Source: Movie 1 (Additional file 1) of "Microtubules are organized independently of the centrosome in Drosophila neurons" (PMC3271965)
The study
The authors image neurons in Drosophila embryos and larvae, and test whether the centrosome has a role in organizing the microtubules of axons and dendrites.

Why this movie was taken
It is part of the live imaging of dendritic arborization (da) sensory neurons in uninjured living embryos during dendrite outgrowth. EB1-GFP, driven by 1407-Gal4, binds growing microtubule plus ends, which show as moving spots (comets). RFP-Fzr marks centrioles. Zeiss LSM 510 confocal. Two panels show the same field in inverted grey (signal is dark). They carry no channel names; from their appearance and the paper's figure, the left is EB1-GFP and the right RFP-Fzr. In the first frame an arrow on the right points to an Fzr spot, and a small asterisk on the left lies beside a thin process; the caption does not explain these marks. The clock runs from 0 to 135.45 s. Scale bars 10 µm.

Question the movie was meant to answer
Where do growing microtubule ends appear and move in an embryonic da neuron, and how does this relate to the position of the centriole marker?

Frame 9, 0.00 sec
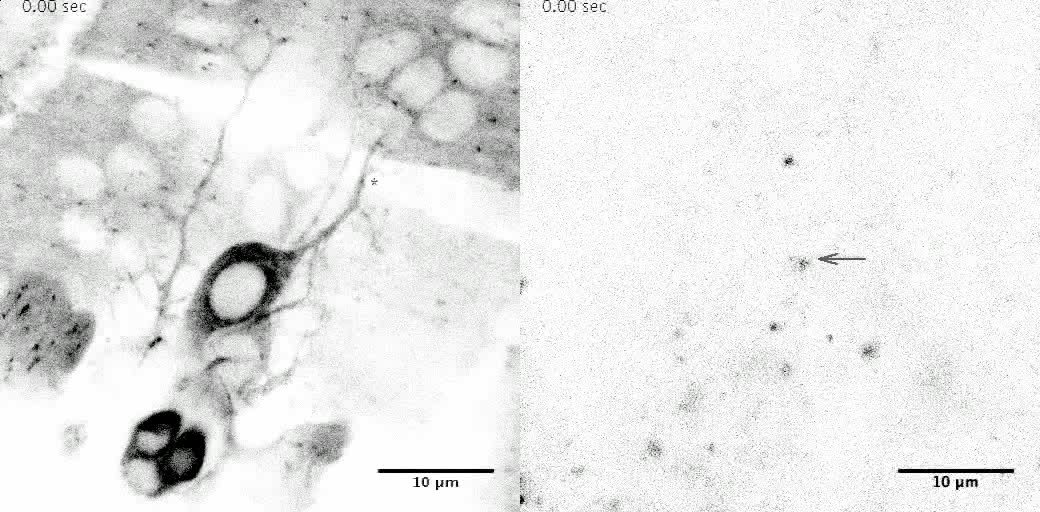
This is a dendritic arborization sensory neuron in the embryonic body wall, extending the branches that will spread beneath the epidermis. Its cell body surrounds a large nucleus that largely excludes EB1-GFP, and a tapering trunk leaves one corner and divides into thin dendrites. Growing these branches requires microtubules to carry cargo and support the processes. EB1 binds briefly to the cap of a growing plus end, so moving comets report where polymerization occurs and in which direction, though not necessarily where a microtubule was nucleated.

In many dividing animal cells the centrosome is the main nucleation site. If it also organized this neuron's array, comets should emerge repeatedly near the centrioles and radiate outward. If nucleation is dispersed, they should arise elsewhere without that focus.

At time zero, the arrowed RFP-Fzr spot maps to cytoplasm between the nucleus and the dendrite base, so it is probably this neuron's centriole. Other Fzr spots fall over surrounding tissue and probably belong to other cells. EB1-GFP fills the cell body so densely that single comets are hard to distinguish, whereas discrete puncta are clear in a neighbouring cell. Thin processes contain darker points that may be comets, but one frame cannot establish movement or origin.

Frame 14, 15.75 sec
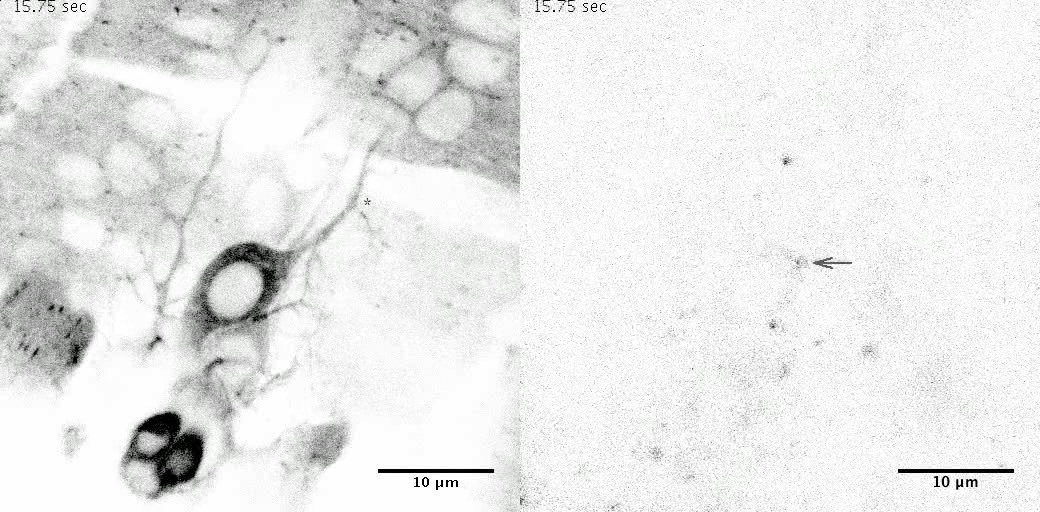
A microtubule in the dendrite is growing toward the cell body. The asterisk now proves to be a tracking mark: it accompanies an EB1-GFP comet that can be followed in every frame, advancing about 1.6 µm down the dendrite at a steady 0.11 µm/s, a plausible speed for plus-end polymerization. Because EB1 rides the plus end, this microtubule's minus end should lie farther out in the dendrite.

A second, unmarked comet probably appears at 9.45 s in a thin side branch and advances about 0.7 µm by 15.75 s toward the branch point where that twig joins the same dendrite, so it too grows toward the cell body. Larval da dendrites are mostly of this orientation, but in outgrowing embryonic ones only 40-50% of growing microtubules have their minus ends out (PMC3570434). Two comets therefore cannot establish this neuron's overall polarity.

The presumed centriole stays between the nucleus and the dendrite base, well ahead of both comets, so this growth is not radiating from it. Neither comet locates nucleation, since an existing microtubule may simply have resumed growth. In the neighbouring cell, short comets change position with no obvious single focus, while dense EB1-GFP hides any comets near the centriole.

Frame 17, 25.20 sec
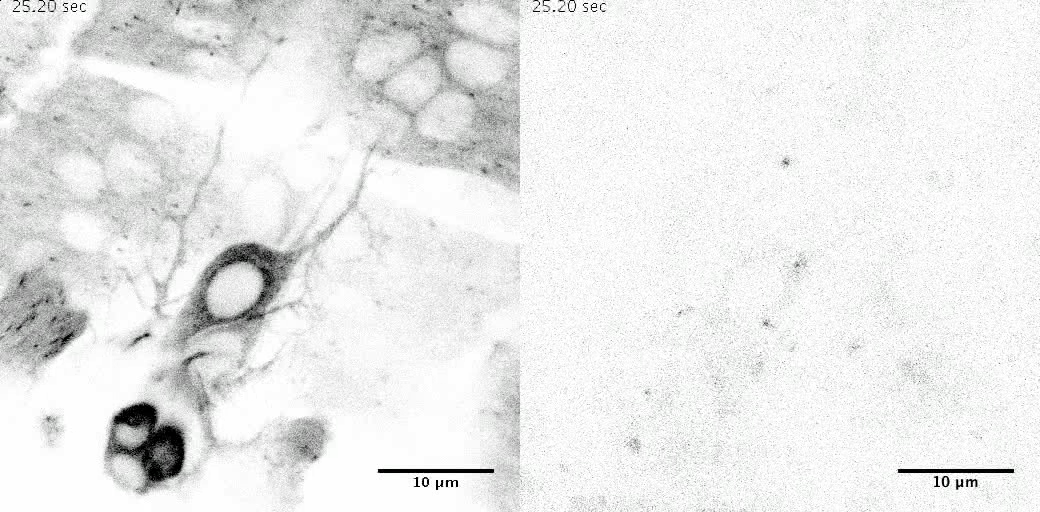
The tracked microtubule keeps growing down the dendrite toward the cell body at an almost unchanged rate. Its comet advances about 0.8 µm more by 22.05 s, roughly 0.12 µm/s, while the asterisk itself jumps farther than the comet. The comet is last seen as it reaches the branch point, about 6-7 µm short of the dendrite base, and is gone by 25.20 s. The microtubule may have stopped growing there and shed its EB1 cap, or its tip may have left the focal plane. Either way, the comet is not seen to reach the cell body. The side-branch comet also remains near that junction at 18.90 s, then cannot be separated from the mark.

The presumed centriole's arrow disappears, but its RFP-Fzr spot stays between nucleus and dendrite base, and no comets can be seen streaming from it into this dendrite.

At 25.20 s everything in the lower part of the field, whatever its tissue, is displaced 1-2 µm the same way, while everything above stays put. That pattern fits a jerk of the whole embryo while the lower lines were being scanned, rather than one tissue sliding under another. It also explains why comets in the neighbouring cell lengthen into streaks, which cannot be read as faster growth.

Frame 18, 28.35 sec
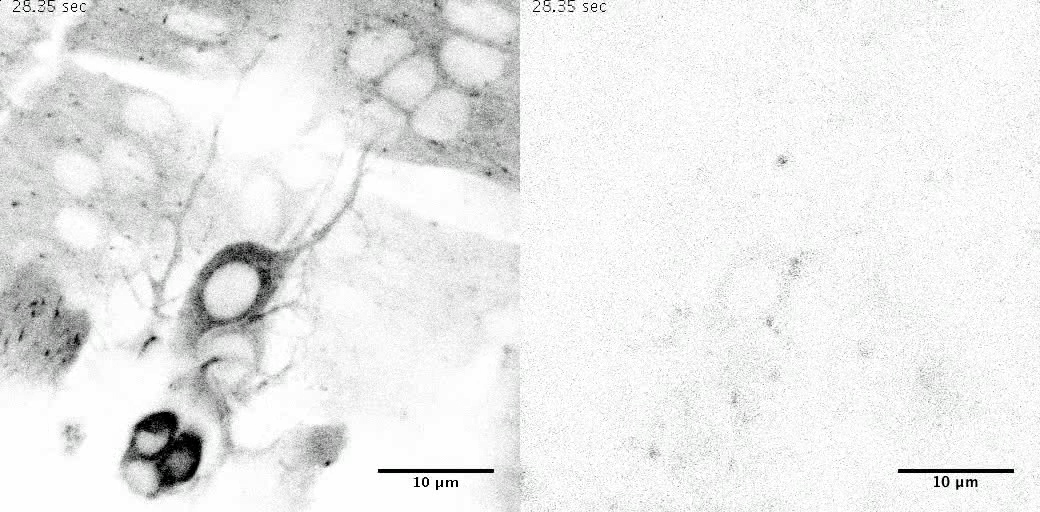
The embryo returns to its earlier position within 3 s, and this recovery outweighs any microtubule growth visible here. Everything that had been displaced in the lower part of the field comes back: the EB1-rich cell cluster moves about 1.6 µm and ends close to where it lay at 22 s, while the neuron and upper tissue drift only about 0.3 µm. A brief whole-body twitch that was caught while only the lower lines were being scanned explains this better than tissue layers shearing. Muscle activity could cause it, but the cause is not visible.

The presumed centriole moves only slightly, with the neuron's nucleus, and stays between nucleus and dendrite base. Because the displacement sorts by when each part was scanned, moving with the nucleus is no independent test of ownership; the spot's position remains the evidence that it belongs to this neuron.

In the neighbouring cell, the long EB1-GFP streaks give way to shorter comets, strengthening the view that motion during scanning stretched them. No new comet can be followed in the neuron's dendrites, and dense EB1-GFP still obscures the area around the centriole, so this interval neither supports nor excludes nucleation there.

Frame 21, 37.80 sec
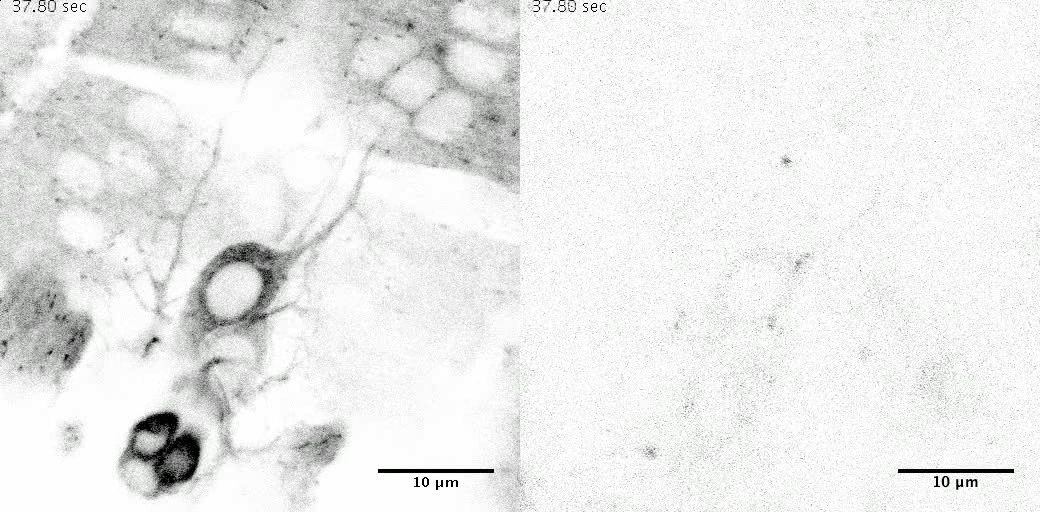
The neuron's microtubule array shows no resolvable growth event here: no comet can be followed through its dendrites, and the branches keep their shape. That says little about outgrowth, as 9 s of growth at the earlier 0.11 µm/s would carry a plus end only about 1 µm, and extension of a whole branch is probably slower still. The body wall has settled, with the neuron drifting only about 0.2 µm and the EB1-rich cluster nearly still.

In the neighbouring cell, EB1-GFP comets keep changing position during this calmer period, so the changes there probably reflect microtubule growth and turnover rather than tissue motion alone.

Faint signal in the Fzr panel outlines the neuron's nucleus and cytoplasm, possibly bleed-through, and places the presumed centriole beside the dendrite base. A second Fzr spot lies below the nucleus, at the soma's lower edge where a paler cell adjoins; it probably belongs to that cell, but one plane cannot settle ownership. Dense EB1-GFP still hides any nucleation at either spot.

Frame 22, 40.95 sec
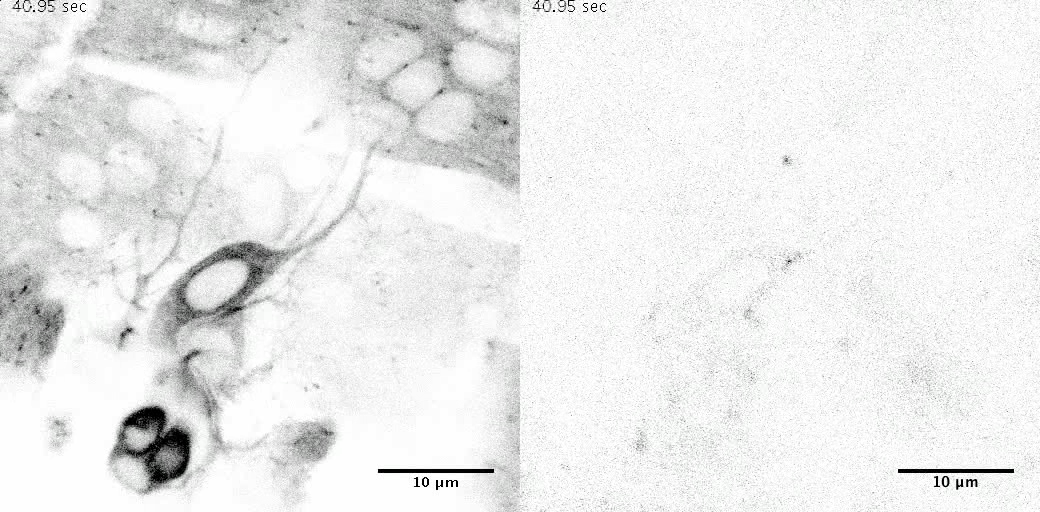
The embryo jerks again, and this is what appears to reshape the neuron, not microtubule growth. The nucleus goes from nearly round to an oblique oval in 3 s, but its upper rim barely moves while its lower rim shifts almost 2 µm, exactly as other structures at the same scan levels do on both sides of the field. The shift peaks at over 2 µm level with the comet-filled neighbour and falls to about 1 µm at the EB1-rich cluster. Because it depends on scan level and not on tissue, the oval is mainly a record of whole-body motion during the scan. It is not evidence that the nucleus was squeezed or that layers slid apart. Muscle contraction could drive such a twitch.

The presumed centriole moves about 0.8 µm, matching the cytoplasm at its level, and remains between nucleus and dendrite base. The second Fzr spot, scanned slightly later, moves about 2 µm. Their changed spacing therefore need not mean centriole transport.

Comets persist in the neighbour but cannot be matched through this jump, and none can be followed in the neuron, so nucleation near its centriole remains untested.

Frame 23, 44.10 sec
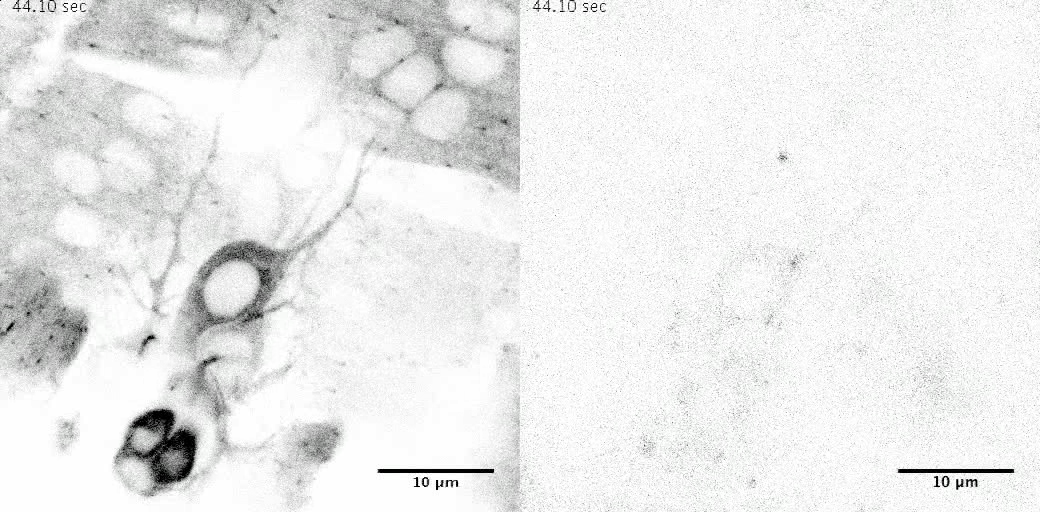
The embryo comes back to rest, and the neuron regains its shape: the nucleus returns from an oblique oval to nearly round within 3 s. The comet-filled neighbour and lower branches return by about 1.5-2 µm and the EB1-rich cluster by about 0.5 µm, leaving the whole field within roughly 0.3 µm of where it lay before the jerk. So complete a recovery, ordered by scan level, fits a brief whole-body twitch, perhaps muscular, that distorted one scan. Whether the nucleus itself was strained cannot be told. Microtubule growth or remodelling would not restore shape this way.

The presumed centriole shifts only about 0.4 µm and keeps its place between nucleus and dendrite base. The fainter second Fzr spot returns with its surroundings beneath the nucleus, which supports passive displacement rather than centriole transport.

The neighbour still contains many EB1-GFP comets without a single focus, but the jump prevents tracking them. No comet can be followed in the neuron's dendrites or near its centriole, so its nucleation sites remain unresolved.

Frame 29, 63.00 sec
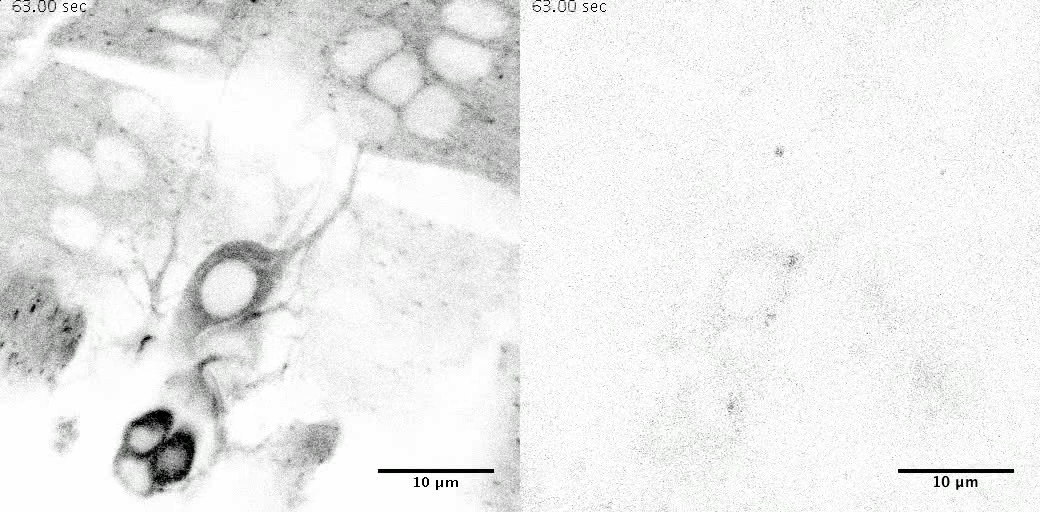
With the body wall calm for most of these 19 s, microtubule growth in the neighbouring cell can be followed. Several EB1-GFP comets advance for 9 s or more at about 0.15 µm/s, and most run obliquely the same way, parallel to the direction in which the neuron's dendrite trunk extends. They start at scattered points rather than fanning out from a focus, so this cell probably has an aligned array with many plus ends facing one side. By contrast, a dark EB1-GFP bar between that cell and the neuron stays put, so it is unlikely to be a single growing tip.

The neuron holds its shape, drifting only about 0.2 µm, and its branches neither extend nor retract visibly. At 63 s the uppermost part of the field shifts about 1.5 µm, including the nuclei-packed sheet there, which looks more like multinucleate muscle than epidermis because its nuclei share continuous cytoplasm. The shift fades steadily down the frame, so another jerk during the scan explains the bend in the distal dendrites, and it says nothing about their anchorage.

The presumed centriole remains beside the dendrite base, with no comets seen leaving it. Another RFP-Fzr spot becomes clear below the neuron from about 57 s, probably by entering focus.

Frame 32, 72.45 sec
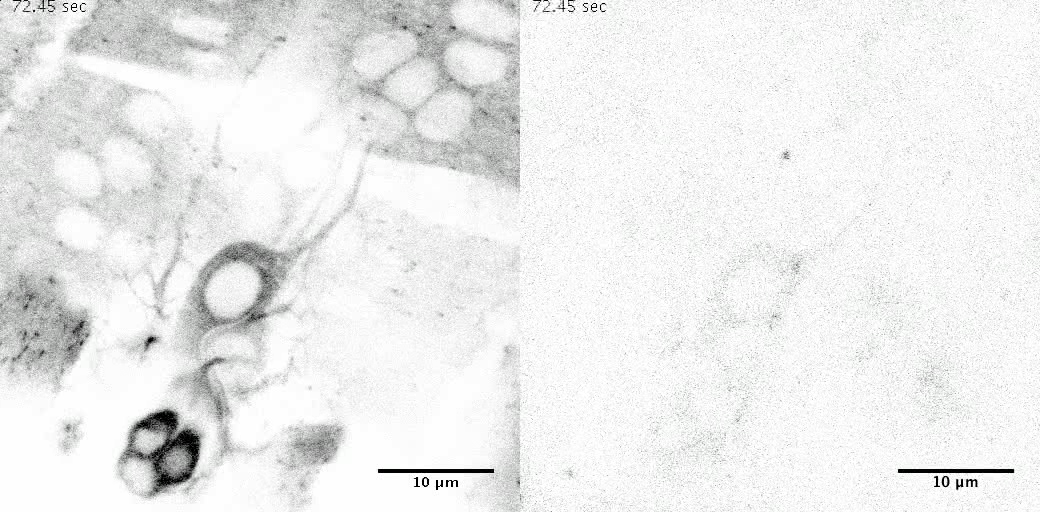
The embryo settles after its last jerk: by 66.15 s the nuclei-packed sheet, probably muscle, has returned about 1.2 µm, and it then drifts less than 0.3 µm. The neuron's nucleus moves only about 0.3 µm overall, and the dendrites keep their branching pattern. The earlier bend was therefore transient displacement, not branch growth.

The presumed centriole moves about 0.4 µm with the nucleus and keeps its place beside the dendrite base, as expected if it is part of this cell. Its signal looks weaker at the end, but that may be focus or noise. The Fzr spot below the neuron fades by 69 s, which suits a centriole drifting out of the focal plane as it had drifted in, not disassembly.

The neighbouring cell's EB1-GFP comets rearrange in every frame, and a curved streak between 66 and 72 s probably marks comets passing along a bent track. They have no shared focus, so its microtubules probably keep growing from dispersed sites. No comet can be followed in the neuron's dendrites or from its centriole.

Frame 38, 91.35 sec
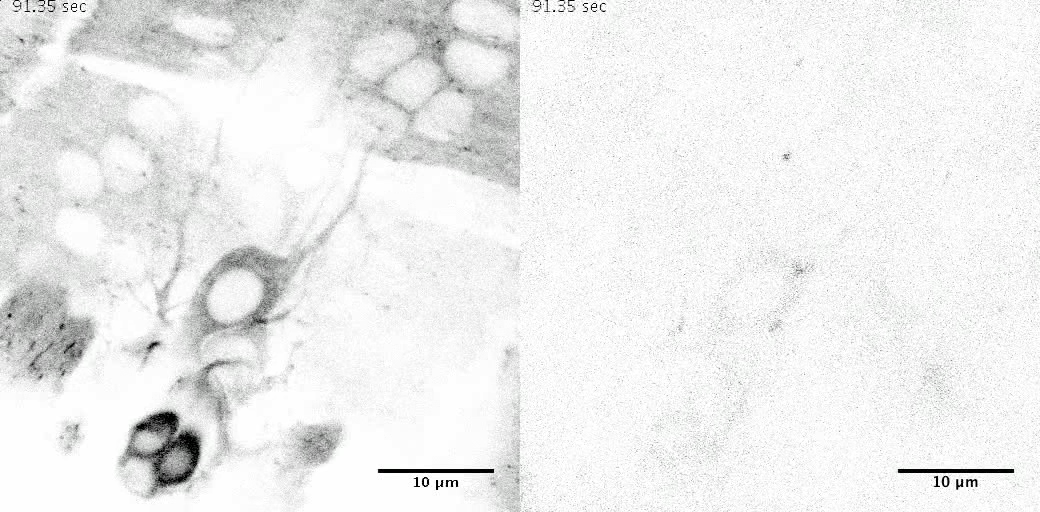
Microtubules keep growing in the neighbouring cell while the neuron stays unchanged. For most of these 19 s the body wall is calm, and a few of the neighbour's EB1-GFP comets can be followed over 9 s or more at about 0.1-0.15 µm/s, again more often toward the side to which the neuron's dendrite trunk points. They are scattered through the cytoplasm with no common focus, so its microtubules probably grow from many places within an aligned array. The fixed EB1-GFP bar beside it barely moves, unlike a growing tip.

Motion returns in the last 3 s: the neuron's nucleus shifts about 0.6 µm and the neighbour's outline deforms as its comets become long oblique streaks. Motion during the scan probably stretches them, as before, so they do not show faster growth.

The presumed centriole's RFP-Fzr signal is compact again by 78.75 s and at the end, beside the dendrite base, so its earlier weakening was probably focus or noise, not loss. A distant Fzr spot beyond the EB1-rich cluster disappears by 85 s, probably leaving focus. No comet can be followed from the neuron's centriole or along its dendrites, so its nucleation sites remain unresolved.

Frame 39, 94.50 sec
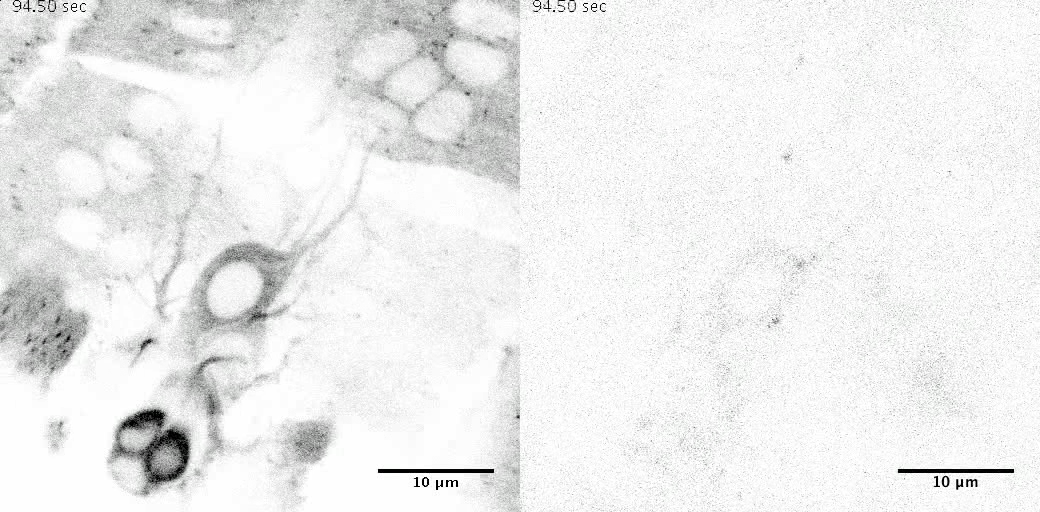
The embryo's body wall is still moving, which accounts for most of this change. The neuron's nucleus moves about 0.6 µm back to its earlier position, while structures in the lowest part of the field, the EB1-rich cluster and the patches on either side of it, shift about 0.7-1.3 µm together and the uppermost sheet hardly moves. Unrelated tissues at one scan level again move alike, so this is better read as motion during the scan than as layers shearing.

In the neighbouring cell, the long oblique EB1-GFP streaks give way to many short comets dispersed through the cytoplasm. That repeats the earlier pattern and supports motion during scanning as the cause of the stretching. The comets share a slant but no focus, although the jump prevents matching individual tips.

The presumed centriole moves about 0.4 µm with the nucleus and stays beside the dendrite base. The second Fzr spot, below the nucleus, also follows its surroundings. No comet can be followed in the neuron, so nucleation near its centriole remains untested.

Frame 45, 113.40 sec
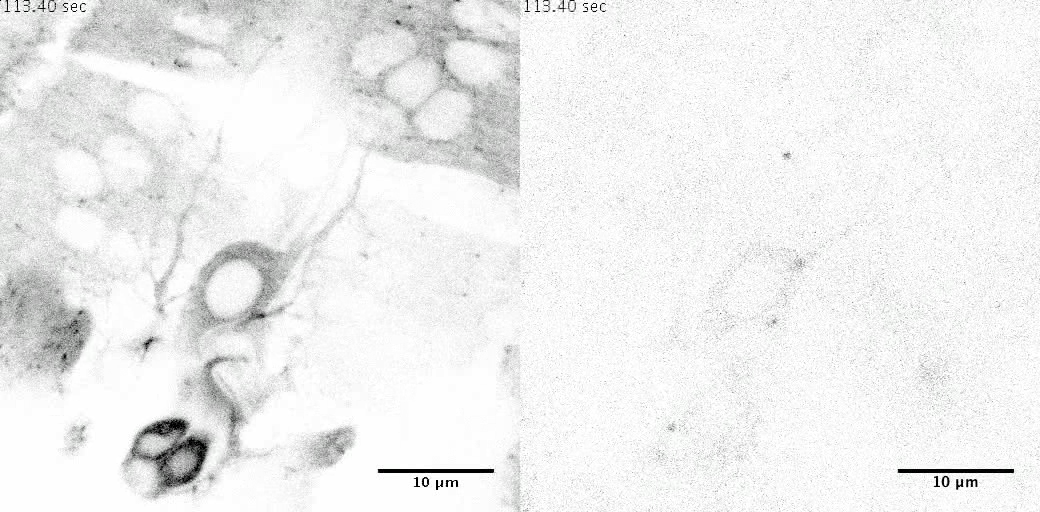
The neuron and its presumed centriole hold still while a brief jerk distorts the lowest part of the field. The body wall is mostly calm until 110 s; then, at 113 s, everything in the last part of the scan, the EB1-rich cluster, both neighbouring patches and the lower part of the process beside the cluster, is displaced about 0.5-1.2 µm. That process bends sharply where the displaced lines begin, and its upper end does not move, so the bend records motion during the scan rather than growth or a local pull on one tissue.

During the calm, the neighbouring cell's EB1-GFP comets again rearrange in every frame, and a few can be followed at about 0.14 µm/s along the cell's usual slant. They have no common focus, fitting microtubule growth from dispersed sites.

The centriole's RFP-Fzr spot remains beside the dendrite base, and the second spot below the nucleus barely moves. Another spot, over the EB1-rich cluster, probably belongs to one of its cells. No comet can be followed from the neuron's centriole or along its dendrites.

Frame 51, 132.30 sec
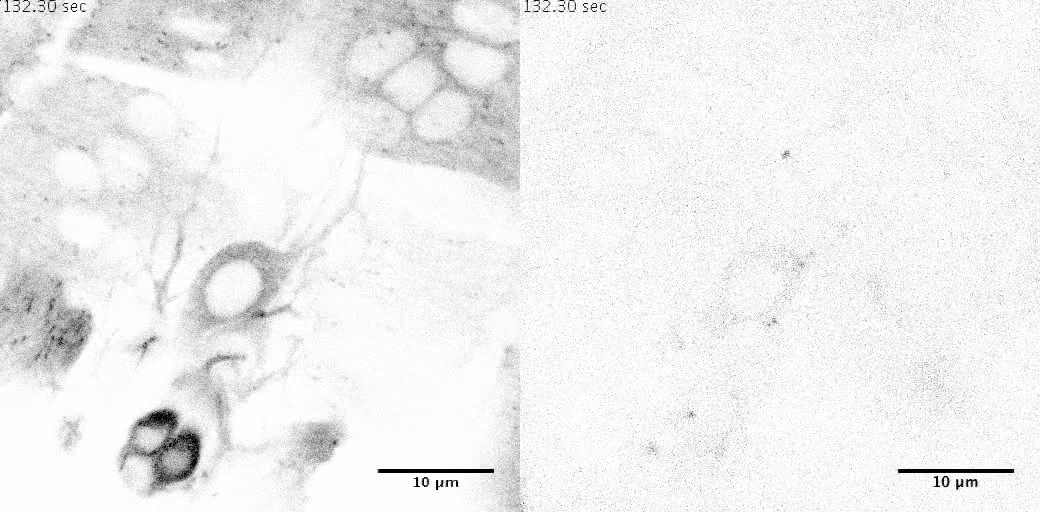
The embryo returns to its earlier position by 116.55 s and then stays calm, so most of this interval is rest. The process beside the EB1-rich cluster loses its sharp bend as its lower part comes back about 1 µm, and the small EB1-GFP patch rounds up again. Everything displaced in that scan lies within about 0.3 µm of its position at 110 s, so the bend left no lasting change in cell shape.

The neighbouring cell's comets change in every frame without a common focus, which in this calm period reflects microtubule growth and turnover rather than motion. Individual comets are harder to follow securely here than before, so their direction is not clear.

The presumed centriole and second Fzr spot hold their places, although the first is weak at the end, within its usual flicker. From about 122 s two steady Fzr spots lie at the edges of the EB1-rich cluster, perhaps centrioles of separate cells. No comet can be followed securely in the neuron, even though its cell body is now dim enough for comets to be less hidden, so nucleation near its centriole remains unresolved.

